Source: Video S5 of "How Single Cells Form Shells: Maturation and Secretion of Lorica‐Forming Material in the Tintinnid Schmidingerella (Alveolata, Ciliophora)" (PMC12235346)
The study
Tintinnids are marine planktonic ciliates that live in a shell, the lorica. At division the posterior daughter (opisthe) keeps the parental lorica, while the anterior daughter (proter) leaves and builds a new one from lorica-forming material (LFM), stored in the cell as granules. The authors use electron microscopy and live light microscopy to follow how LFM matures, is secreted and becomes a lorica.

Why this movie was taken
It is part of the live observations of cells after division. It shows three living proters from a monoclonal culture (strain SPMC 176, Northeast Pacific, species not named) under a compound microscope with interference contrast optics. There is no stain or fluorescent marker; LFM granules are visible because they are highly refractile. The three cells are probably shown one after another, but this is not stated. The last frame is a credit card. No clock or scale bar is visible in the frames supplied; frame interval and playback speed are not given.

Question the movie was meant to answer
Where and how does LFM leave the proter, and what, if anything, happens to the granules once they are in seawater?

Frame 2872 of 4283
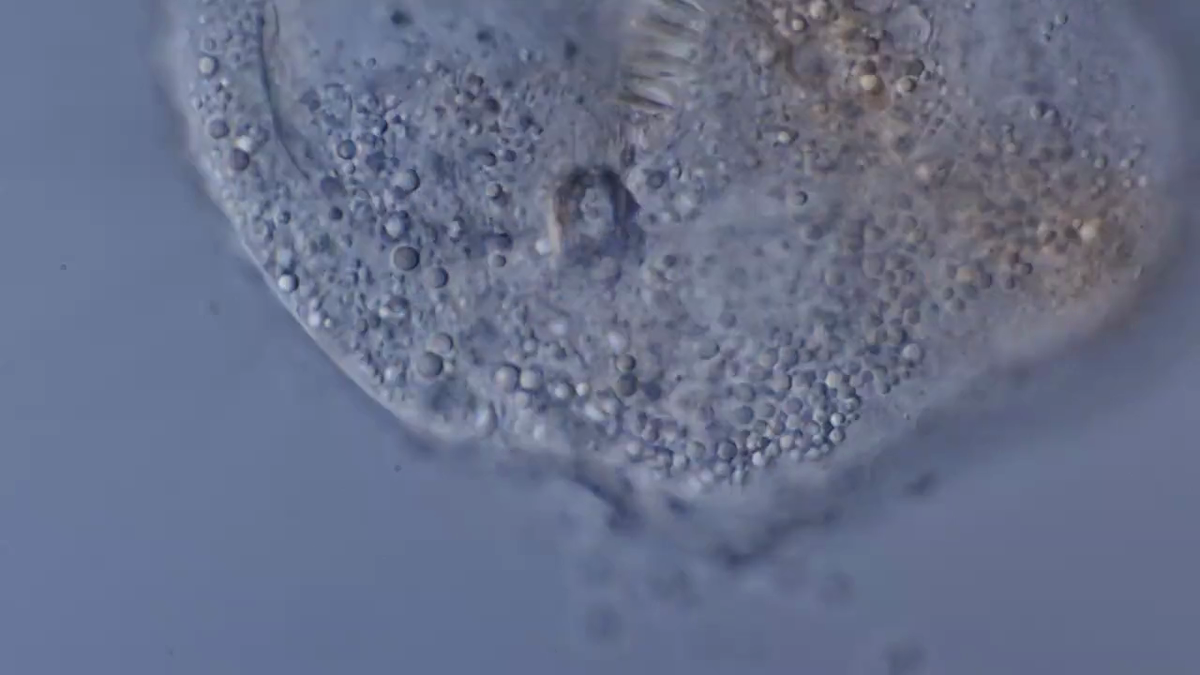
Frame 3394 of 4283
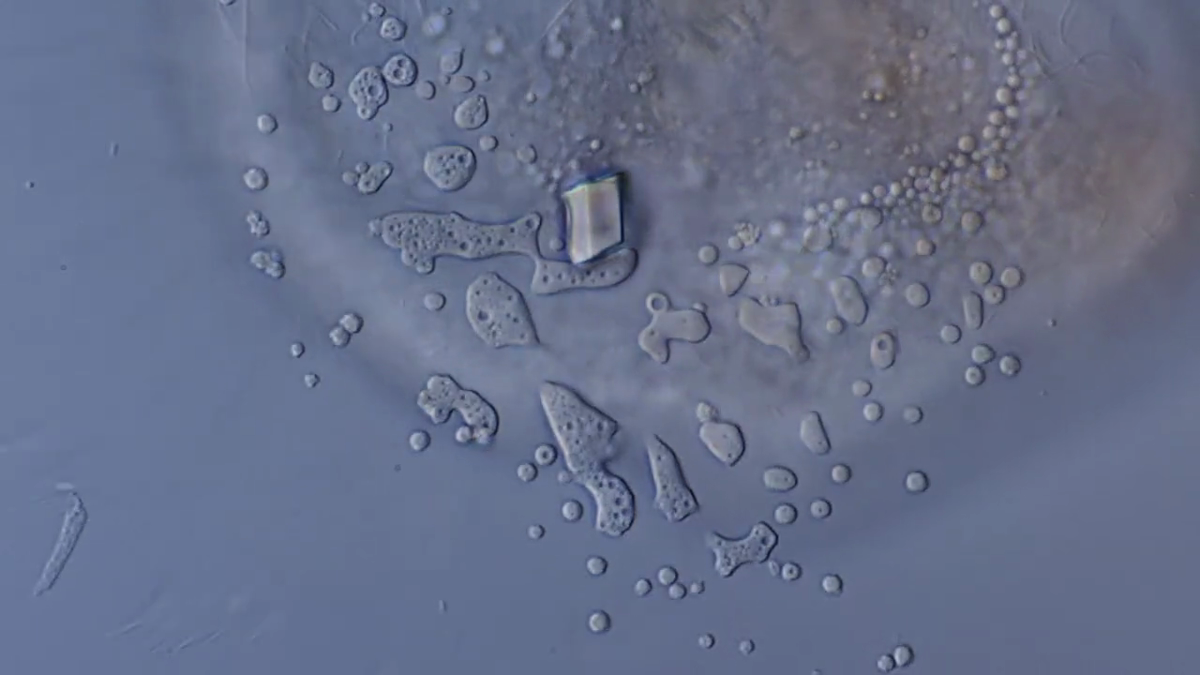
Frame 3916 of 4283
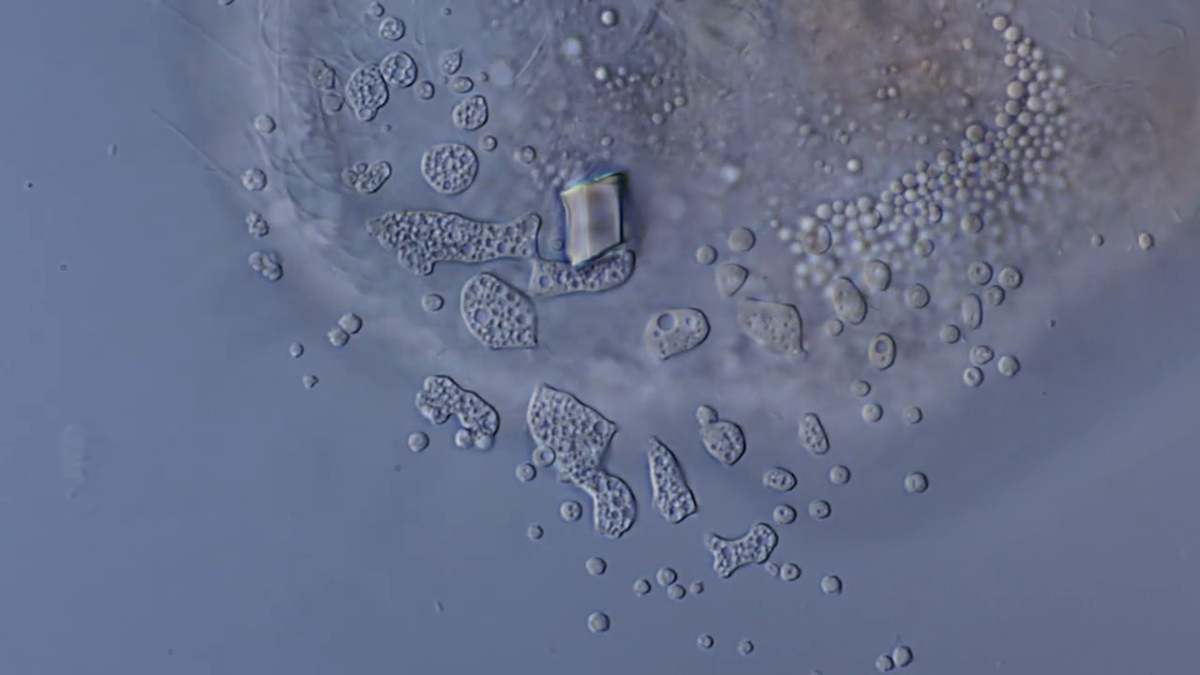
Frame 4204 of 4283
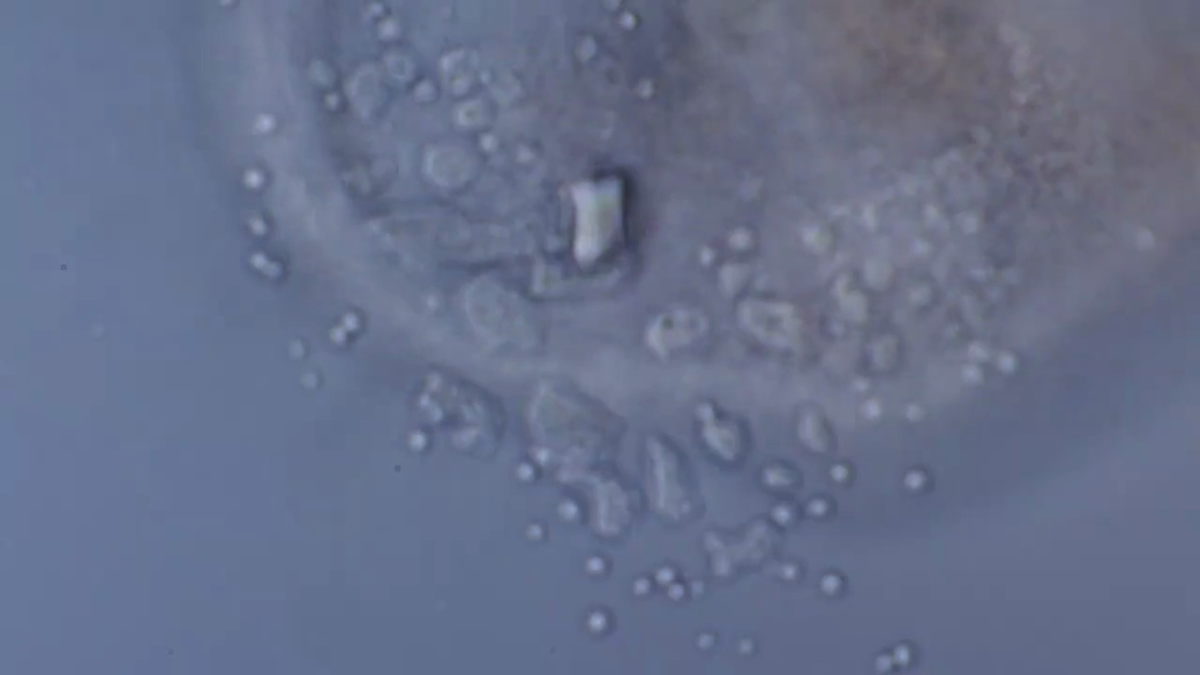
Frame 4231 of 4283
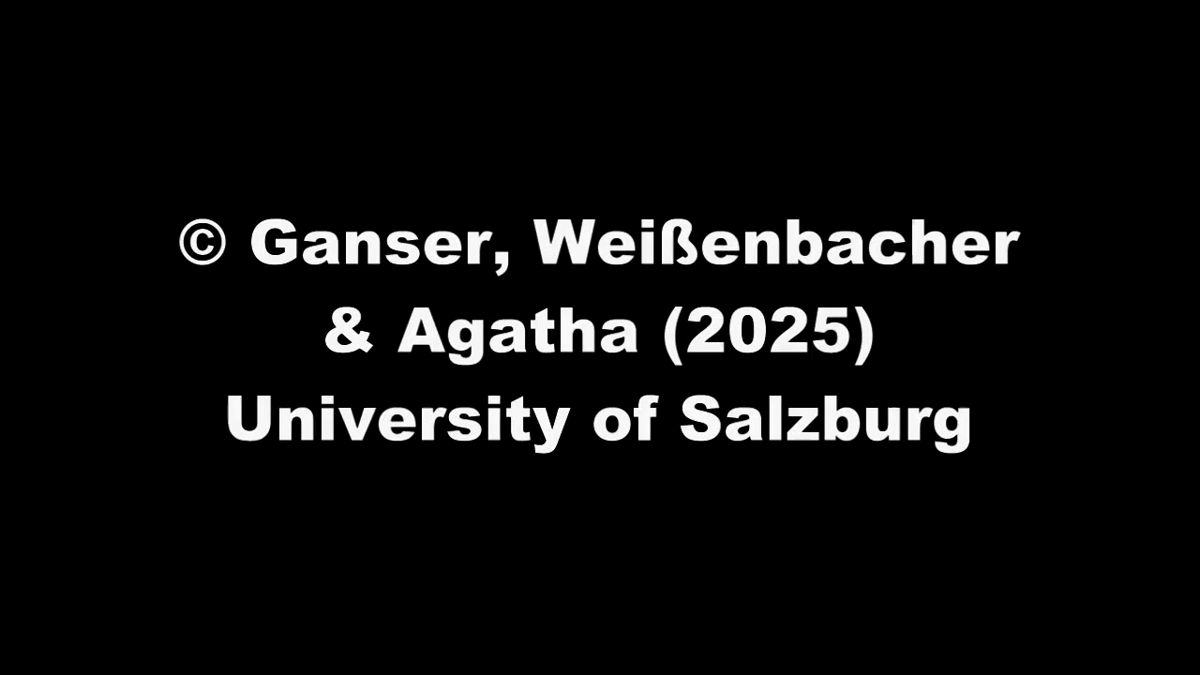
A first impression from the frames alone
Vacuolation depends on body size: patches foam while adjacent lone beads stay nearly plain. Seen: beads and patches share one focal plane and the same seawater. By 3874 the patches are full of pits while most lone beads are plain or carry one spot. Inference: pits may need a minimum volume, small beads may lose the segregating component by diffusion, or the lone beads may be a different granule class. The notes mention this contrast, but it is a testable constraint: seawater contact alone is not enough. Isolated beads in the companion Video S4 reportedly vacuolate mainly when large, which agrees.

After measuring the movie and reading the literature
Bigger shell-material droplets turn foamy, tiny ones barely
Shell material released by this ciliate turns foamy in most merged blobs while small separate droplets beside them stay nearly solid, which the authors already report; in one companion clip, separate round droplets also foamed and swelled more the bigger they were, so merging may not be the only requirement.

Tintinnids build shells from granules that leave the cell, merge in seawater and turn foamy. The first reader saw merged patches foam while lone beads beside them stayed nearly plain, and proposed that body size decides.

The test that would settle this, equal-aged merged and never-merged bodies of the same size, cannot be run: no release histories are shown. The size test that can be run inside this movie did not succeed. Among 16 outlined bodies foaminess rose only weakly with area (rho 0.38, p 0.14), position in the field did better, and among 31 lone beads there was no correlation.

The contrast itself is partly confirmed, in one cell. At frame 3873, 10 of 16 outlined bodies are clearly foamy, but six are smoother than the median lone bead, and patches I and G, similar in area, differ fivefold. Slightly over half of the beads carry a spot or chamber by my unblinded count. Some smooth bodies were still changing shape early in the sequence; that youth explains them is inference.

Support for size comes from one field of separate round beads in Video S4. Of 30 tracked beads, 1 of 7 in the smallest class and 7 of 7 in the largest widened by more than 0.5 px. The relation held at four edge thresholds (rho 0.87-0.91) and before a late sharpness step. One cruder radius measure did not show it (rho -0.09). Large beads gained chambers without visible merging during the clip, though they may have merged earlier.

So size is partly supported: seen as a grading among separate beads in one field, not shown to override merging, age or position. No mechanism was tested: minimum volume, diffusive loss and rare nucleation remain open, and hidden chambers in the smallest beads are not fully excluded.

The source already reports the main contrast. Figure 9 shows this field and says only fused granules distinctly expand; the Discussion says isolated granules form only a minute chamber. Figure 8 shows similar released beads and a foamy piece, without size analysis. Figure 10 and Figure S11 do not test it. Size-biased vacuolation is known in synthetic DNA droplets. What is left is a modest refinement: merging may matter largely because it makes droplets bigger. Filming single granules from release and plotting chambers and swelling against volume would test it.

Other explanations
1. Merging itself is the trigger (the paper's wording), about 25%. For: the foamy bodies A-G in Video S5 have merged outlines and Figure 9 follows granules merging into patches. Against: separate beads foam in Video S4 without visible merging in the clip; merged triangle N and patch I stay nearly plain at 3873. Not excluded: large Video S4 beads may have coalesced earlier.
2. Age, position or local chemistry near the cell alone, about 10%. For: position outperforms area in 16 bodies at 3873, and H, I and N were still changing shape between 3161 and 3393. Against: position has no independent effect at 4129 (partial r -0.06), and plain beads lie beside foamy patches in the outer zone.
3. Optical limit: chambers in small beads hidden by the DIC rim, about 10% as the full answer. For: rim signal dominates small beads. Against: the smallest Video S4 beads do not measurably swell.
4. Different granule class, about 5%. Against: authors find both size classes ultrastructurally and chemically identical; their released forms were not compared.
Artefacts: focus varies in Video S5, but bodies were compared within the same frames. Haze over the cell may lower contrast of H, I, N and O. Beads move at a cut at Video S4 frame 3319, so measurement started later.

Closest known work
Nearest: PMC12235346 (source, opened) reports the same contrast and assigns it to fused versus isolated granules. Left as new: only the size grading among 30 separate beads in its own Video S4.
PMC10275875 (opened, passages): enzyme-treated DNA droplets, where 'certain larger droplets showed the appearance of vacuoles' and the droplet tends to swell; same kind of size bias, synthetic system.
PMC11853588 (opened, passages): at least 4.5-fold swelling of the material at whole-lorica level; no individual droplets in the passages read.
PMC8894376 (abstract only, not opened): hollow, vesicle-like condensates.
Campbell 1927: known only as cited by the source (seawater contact makes the material foamy); not read.

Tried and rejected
Edge segmentation of Video S5 merged neighbours, so hand outlines were used. First bead fit locked onto chambers or rims, discarded with its bead statistics. Watershed areas vary with focus, so no swelling claim is made for Video S5. Raw interior texture in Video S4 falls with size because of rim signal; the fixed-disc texture rise correlates only moderately with size (rho 0.41, p 0.02, and not monotonic across bins). A peak-edge radius in Video S4 gave no correlation of growth with size (rho -0.09, p 0.65); its 0.5-px step is coarse and it can lock onto chambers, but it stands as a contrary measurement. Raw minima counts in patches already respond to faint texture at 3169. Literature searches on tintinnid lorica foaming, condensates and secretion found no tintinnid size study beyond the source.

